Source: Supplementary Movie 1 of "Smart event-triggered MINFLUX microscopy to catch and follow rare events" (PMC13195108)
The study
The authors built software that analyses confocal images of living cells as they are recorded and, when it detects a chosen event, starts MINFLUX (single-molecule tracking) in a small region there. They test it on caveolae, endocytosis and virus budding sites.

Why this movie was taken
It is an example of the caveolae experiments. Live PtK2 cells express Caveolin1-EGFP (confocal, grey); its bright peaks are the detected event sites. Sphingomyelin carrying the dye STAR RED (SM-STAR RED) is tracked in 2D by MINFLUX (coloured points; colour probably marks individual tracks, as in the paper's figures). Regions were 1–2 µm wide, each recorded for around 60 s, at room temperature. Single view whose magnification changes: the scale bar reads 10 in the first frame and 5 in the last (unit not printed, presumably µm). Localizations appear in real time. When several regions are recorded one after another, their data are all replayed from t = 0. The printed clock reads +0.00 s in both the first and last frames, so it may not show elapsed tracking time.

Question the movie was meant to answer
Where are the sites chosen for tracking, and how do labelled sphingomyelin molecules move in the small regions around them?

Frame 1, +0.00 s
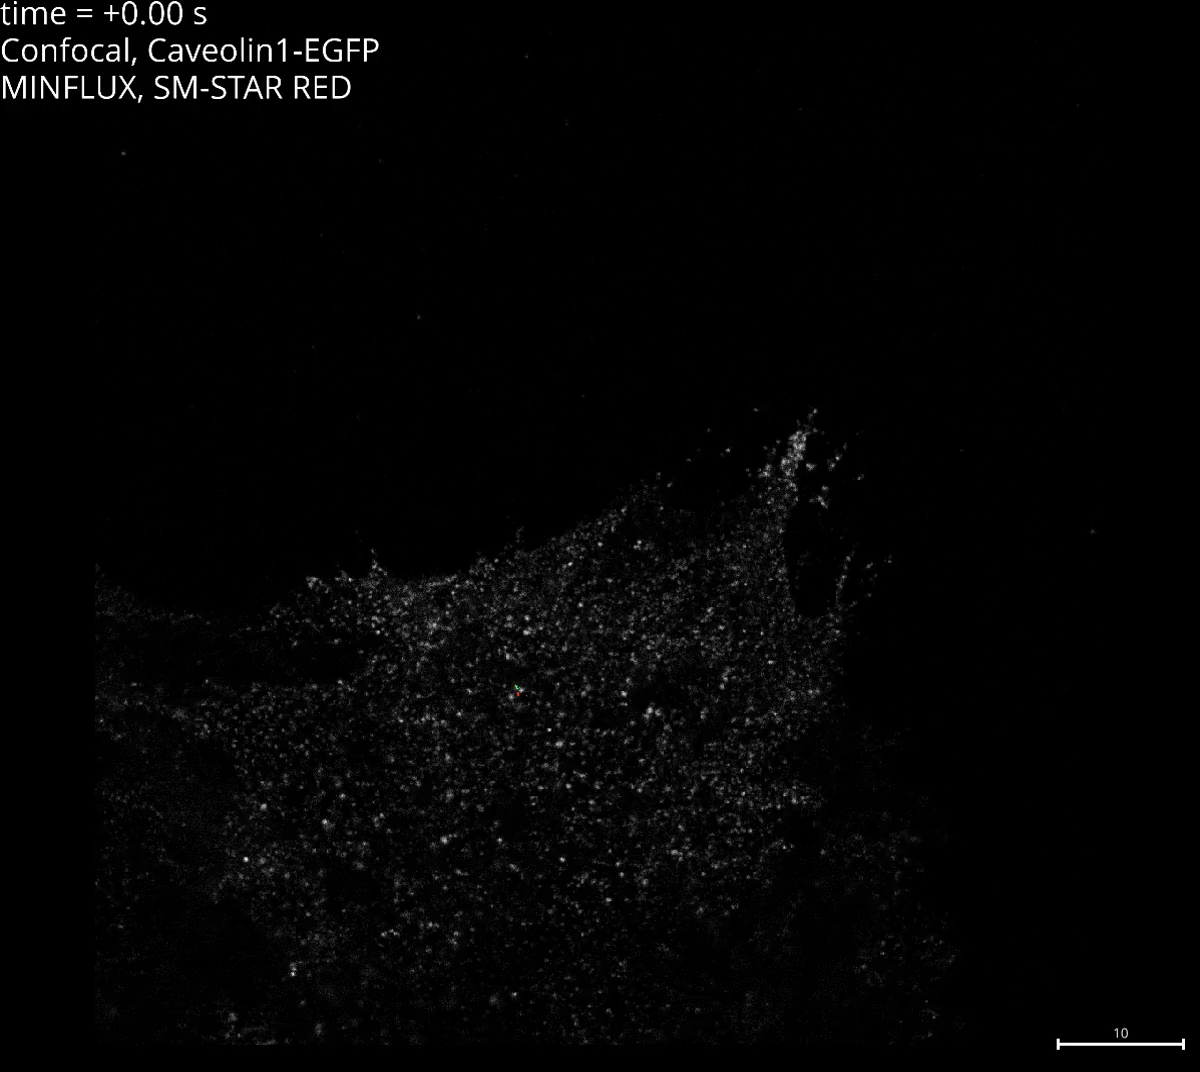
This PtK2 epithelial cell carries Caveolin1-EGFP across much of its membrane, resolved into hundreds of separate puncta rather than a smooth sheet. In work on other cells, caveolin-1 oligomers, with cavin coat proteins, cholesterol and sphingolipids, bend the plasma membrane into flasks some 50–100 nm wide. These buffer membrane tension, take part in lipid handling and signalling, and mostly stay put, with a minority budding off. Because confocal blur exceeds that size, each spot could be one caveola, a cluster, a flatter caveolin assembly or an internal carrier.

The puncta crowd the cell body, follow its concave free edge and extend into the pointed corner and thin projections, which are probably adhesive tips or retraction fibres. The fainter flanking areas may be neighbouring cells expressing less caveolin, or membrane out of focus.

Sphingomyelin normally diffuses laterally in the outer leaflet. The experiment asks how it moves around a chosen caveolin site: whether it passes freely, slows, or is held, perhaps by membrane curvature or lipid–protein interactions. A few SM-STAR RED localizations already lie beside a bright punctum within the cell body, well inside the edge, so one probed site is visible, but a single frame cannot yet show how the lipid moves.

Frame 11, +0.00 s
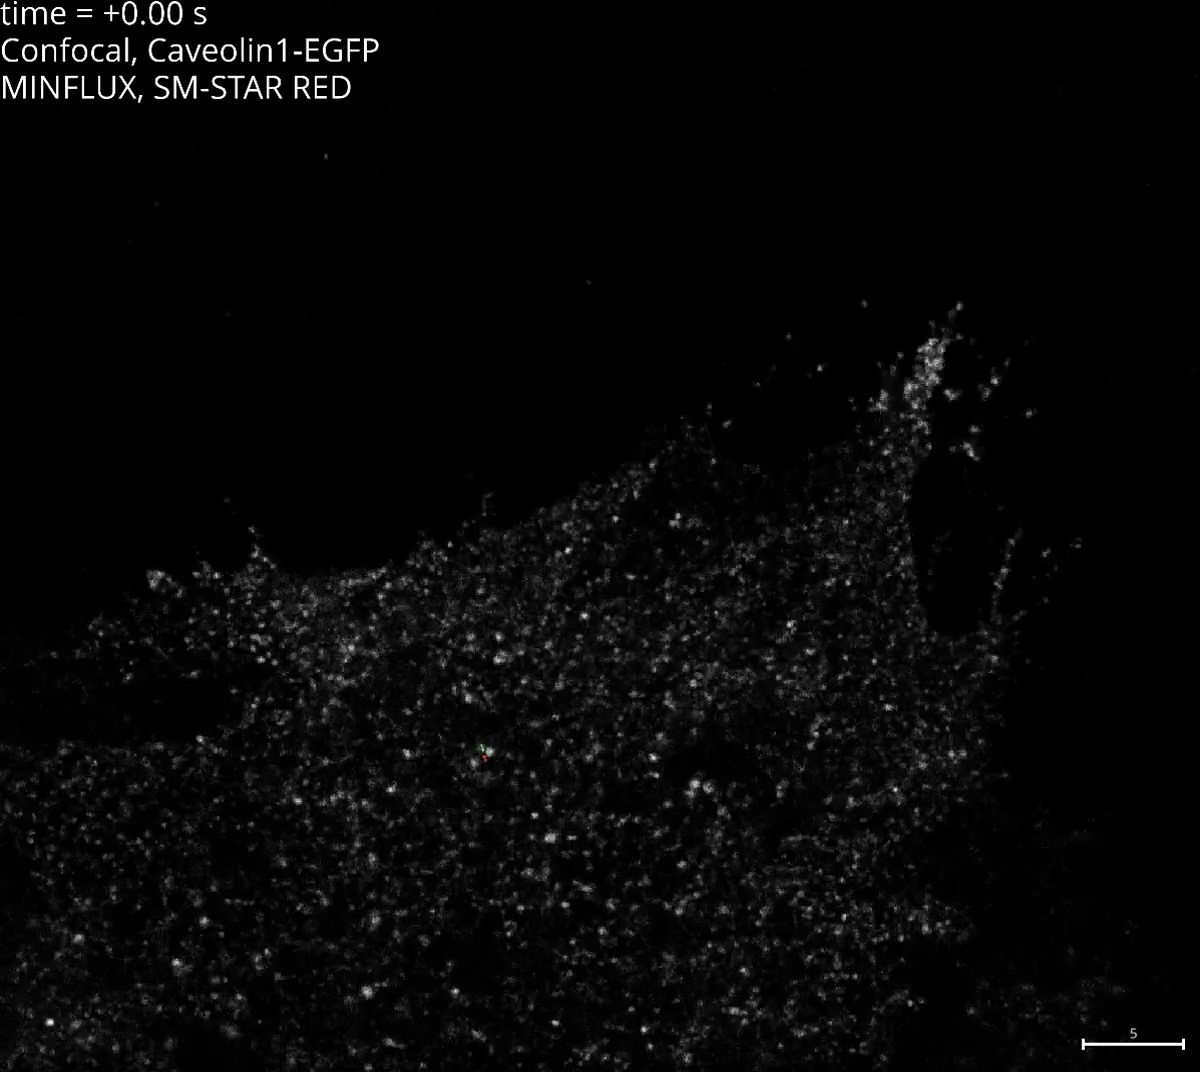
The cell shows no biological change here: the view moves closer while the clock stays at zero. The Caveolin1-EGFP puncta keep the same arrangement throughout, but they are probably one confocal snapshot, so this cannot show that the caveolae are immobile.

The closer view does clarify the probed site. The SM-STAR RED localizations form two small groups, probably separate sphingomyelin tracks, both on one side of a bright caveolin punctum and within a few hundred nanometres of it. Together they span less than about 1 µm, so this patch includes both the caveolin assembly and the membrane beside it. Labelled lipid is therefore found near the site, but neither group can yet be placed in a caveola's neck or bulb.

In other cell membranes, sphingomyelin analogues often diffuse at several tenths of a µm² per second or faster, so an unhindered molecule could cross this patch within about a second. Their stillness here reflects the paused clock and is not evidence of trapping.

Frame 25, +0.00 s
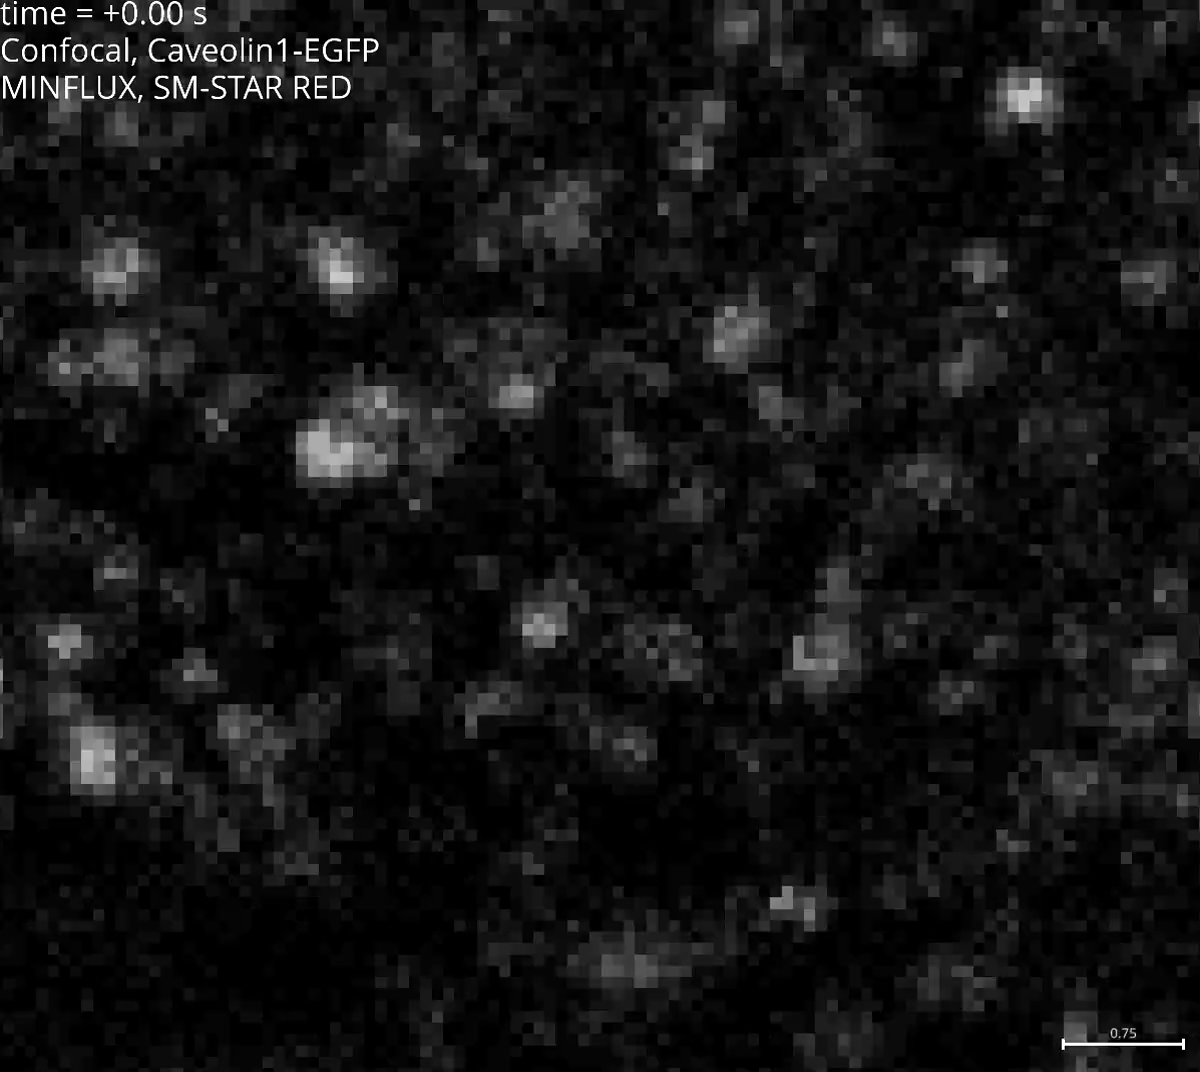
The cell again shows no change over time: the clock stays at zero while the view moves from the probed site to a nearby stretch of membrane closer to the free edge. The SM-STAR RED tracks have left the view, so their absence here says nothing about lipid movement or loss. Sphingomyelin is probably present throughout this membrane, but is seen only where MINFLUX recorded it.

At this scale the caveolin assemblies are clearly unequal. Many Caveolin1-EGFP puncta are about 0.3–0.4 µm across, near the confocal blur, and could each be a single caveola. A few are brighter and lobed, one spreading to nearly 1 µm, and are probably several caveolae close together, as in the clustered caveolae of other cells. Dim patches could be smaller caveolin assemblies or out-of-focus ones. Neighbouring puncta often lie within about 1 µm, so a 1–2 µm tracking region could include several assemblies and the membrane between them, giving sphingomyelin more than one possible place to slow.

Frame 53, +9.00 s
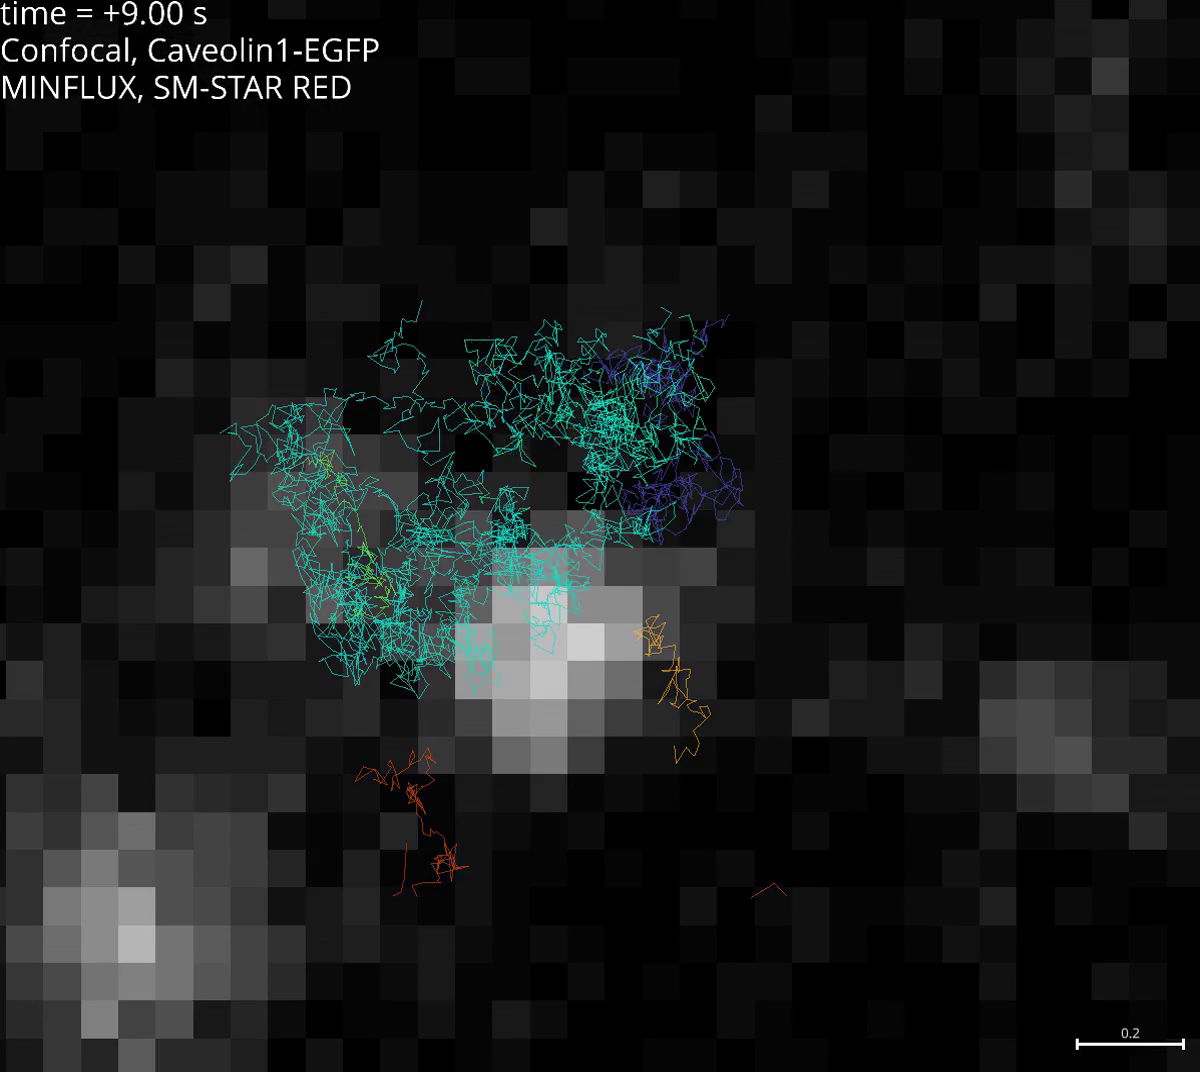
Labelled sphingomyelin is now moving through the membrane around this caveolin site, and the long, tangled paths suggest lateral diffusion rather than lasting capture. Between 1 and 4 s, the largest track, probably one molecule, explores the dim Caveolin1-EGFP patch and the gap beside the bright punctum. By 9 s it has overlapped the punctum's upper part and spread beyond it, covering about 0.9 µm. Shorter tracks skirt the punctum's edge or cross caveolin-poor membrane.

A molecule held in one caveola should leave a knot 50–100 nm wide over the punctum. Instead, one of the densest tangles, just over 0.1 µm across, lies outside the bright signal, perhaps from chance returns or brief confinement by the actin-based membrane skeleton. Taking seconds to spread this far suggests slower movement than I estimated earlier, though room temperature and easier tracking of slow molecules could contribute. The unvisited lower punctum is too sparsely sampled to show exclusion, and overlap with blurred caveolin signal does not prove entry into a caveola.

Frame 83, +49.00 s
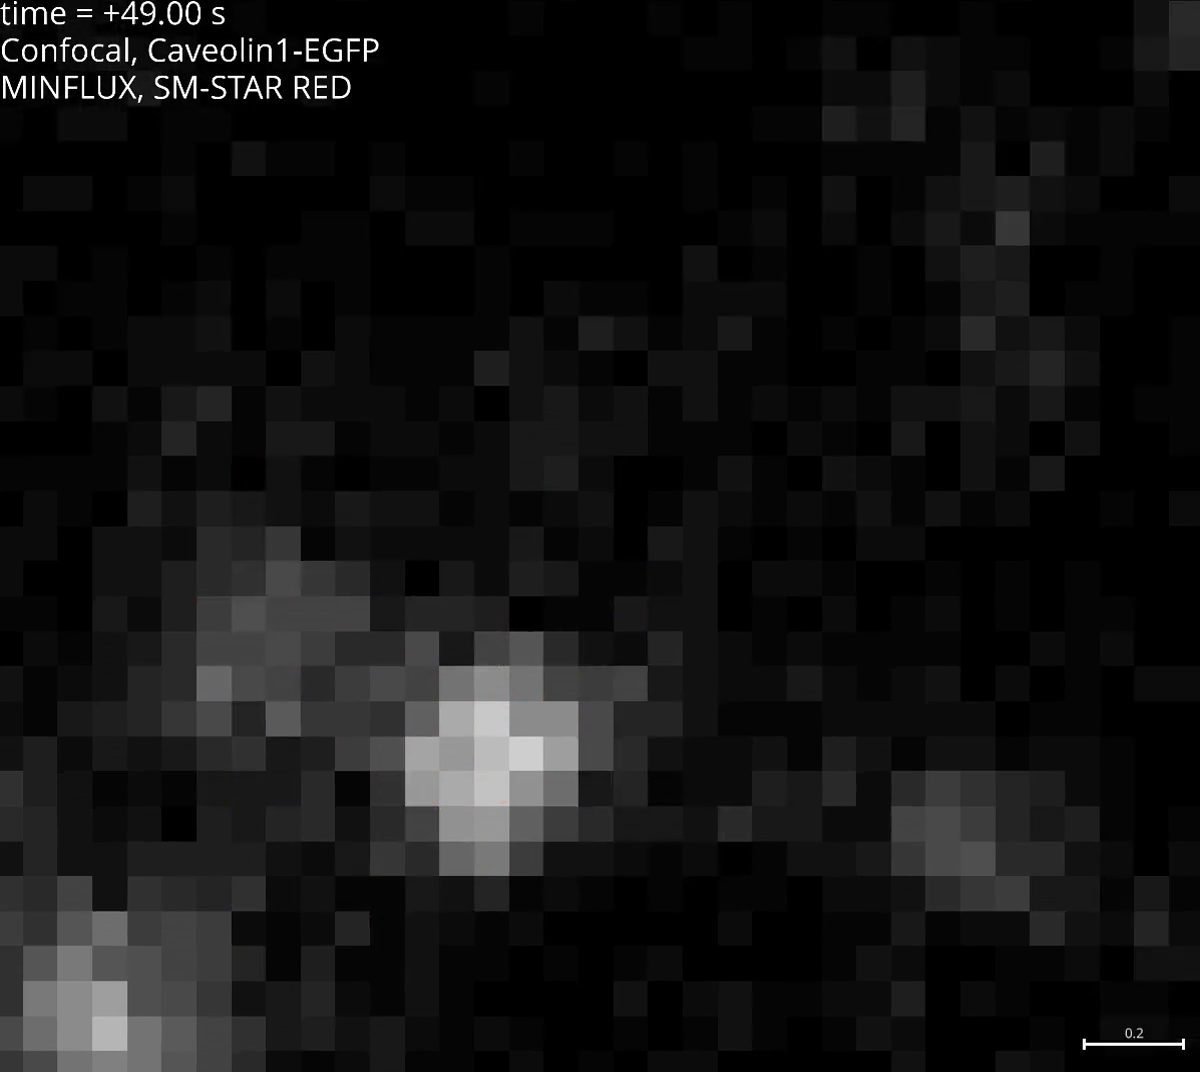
Sphingomyelin keeps diffusing through and around this caveolin site, mostly without lasting arrest. By 16 s a second long track, probably another molecule, has wandered about 0.7 µm from caveolin-poor membrane across the punctum's upper and left parts and out its far side. By 25 s a sparse track also crosses the lower rim of the punctum, so the earlier gap there was undersampling rather than exclusion. Around 41 s the new paths lie mostly in the flanking membrane and over the dim patch.

Two knots about 0.1 µm wide suggest brief slowing: one beside the punctum, where caveolin signal is low, and one over the dim patch. The second could be a lipid held in a caveola, but the first shows that confinement does not require detectable caveolin. Actin-based corrals could produce either, and a caveola may have shifted since the confocal snapshot.

Older tracks fade from the display. After 50 s the clock starts to run back and every track vanishes at once while the same punctum stays in view, so this site's recording has been switched off and no lipid has left.

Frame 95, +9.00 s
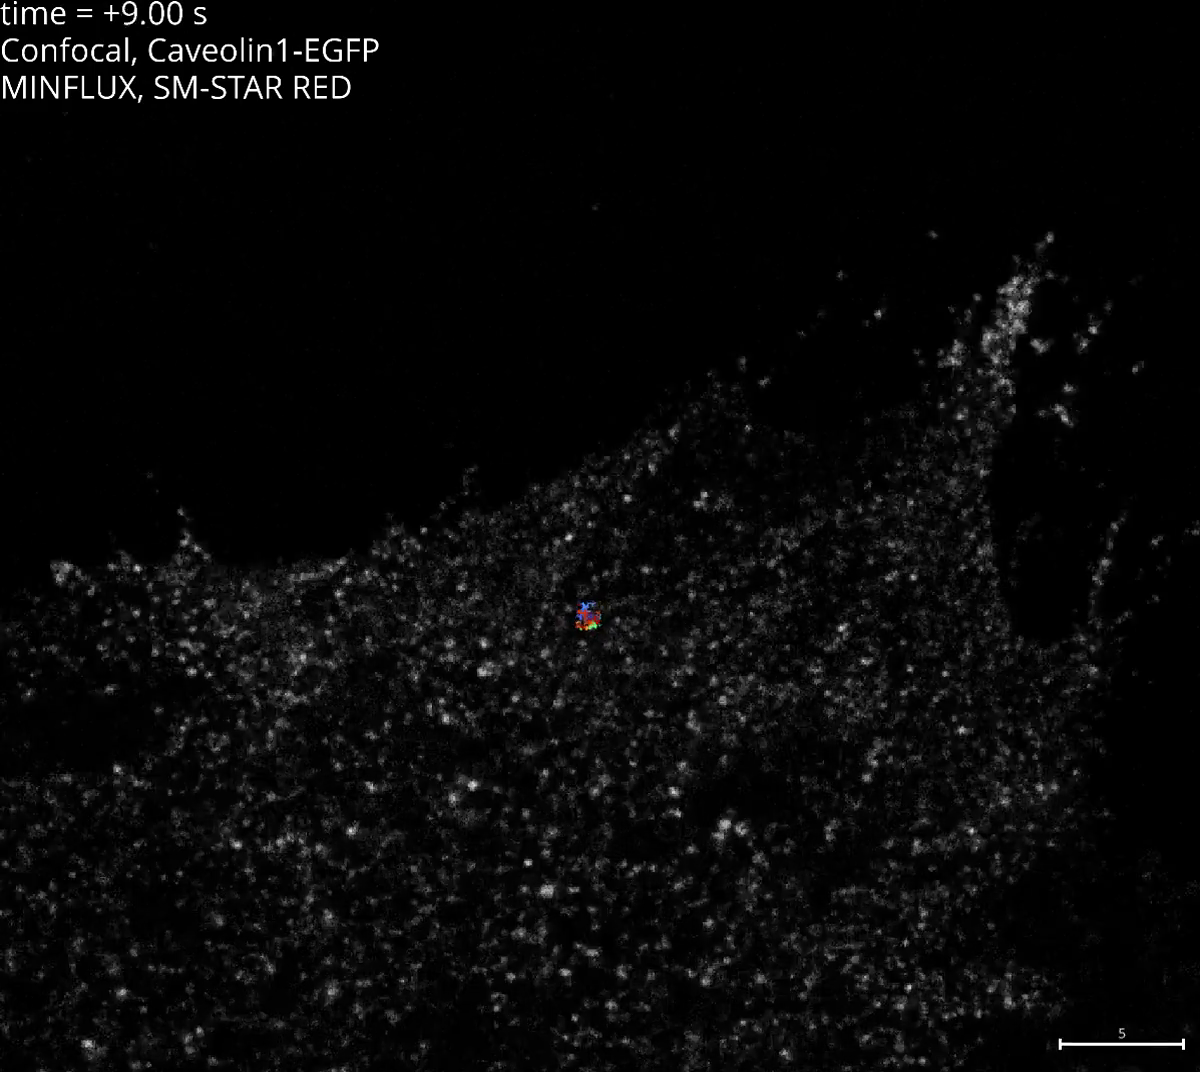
The cell undergoes no new biological event here: the clock runs backwards from 49 to 9 s as the view widens, so the thinning tracks are a rewind and not sphingomyelin leaving. The first punctum was still in view, without tracks, when the widening began; the tracks that then appear surround a different caveolin punctum about 8 µm away, so the recording of a second site is now shown.

Labelled sphingomyelin was sampled there in one patch about 1 µm wide, roughly 6 µm inside the free edge. Pooled, the tracks reach all sides of this punctum and end at nearly straight, square limits. Those limits match a scanned tracking region, not a membrane corral, so lipid probably diffuses on beyond them.

Each site is one among hundreds of similar puncta. It can show how the lipid passes one caveolin assembly, but not whether it behaves alike at the caveolin-dense pointed corner, where membrane tension, curvature and adhesion may differ.

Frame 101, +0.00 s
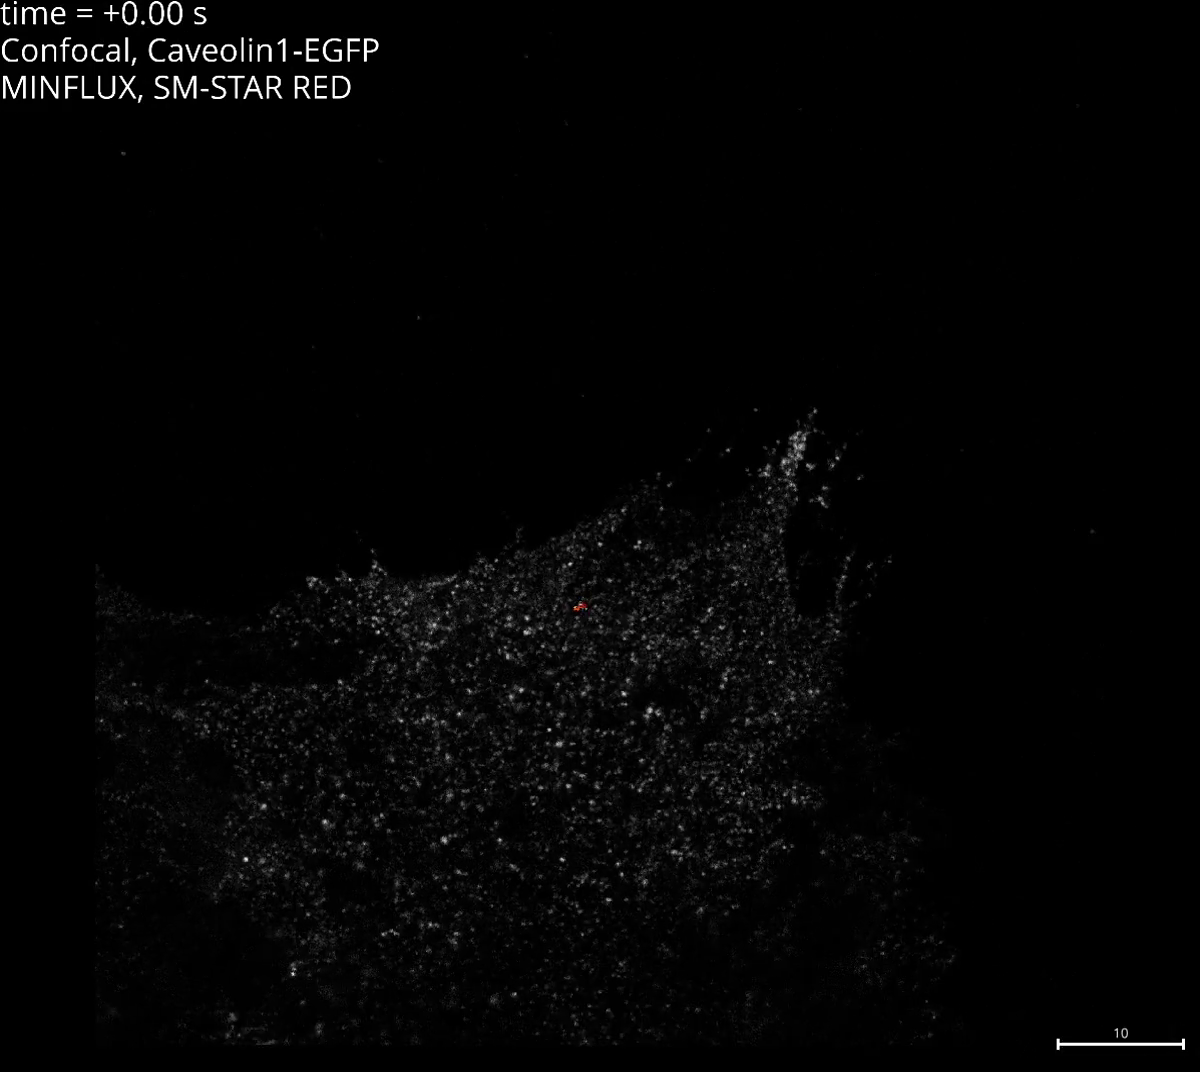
The cell and its sphingomyelin undergo no new change here: the clock rewinds from 9 s to 0 s as the view widens, so the thinning SM-STAR RED tracks are not lipid leaving or being taken up.

Read in forward order, the few localizations at 0 s already spread across much of this second site's width, and by 4 s several tracks reach most of its roughly 1 µm extent. Because this coverage pools tracks that are probably different molecules, it shows that labelled lipid reaches membrane all around the caveolin punctum but gives no diffusion rate.

Only this site is marked in the whole field, about 8 µm from the first, whose tracks are no longer displayed. The sites are therefore shown in turn, and what one recording shows need not hold for the next. At the first, sphingomyelin mostly wandered past the caveolin assembly, with brief local slowing at most. Whether caveolae caused that slowing remains open: the caveolin pattern is probably one snapshot, and testing it would need step-by-step mobility compared on and off many puncta.

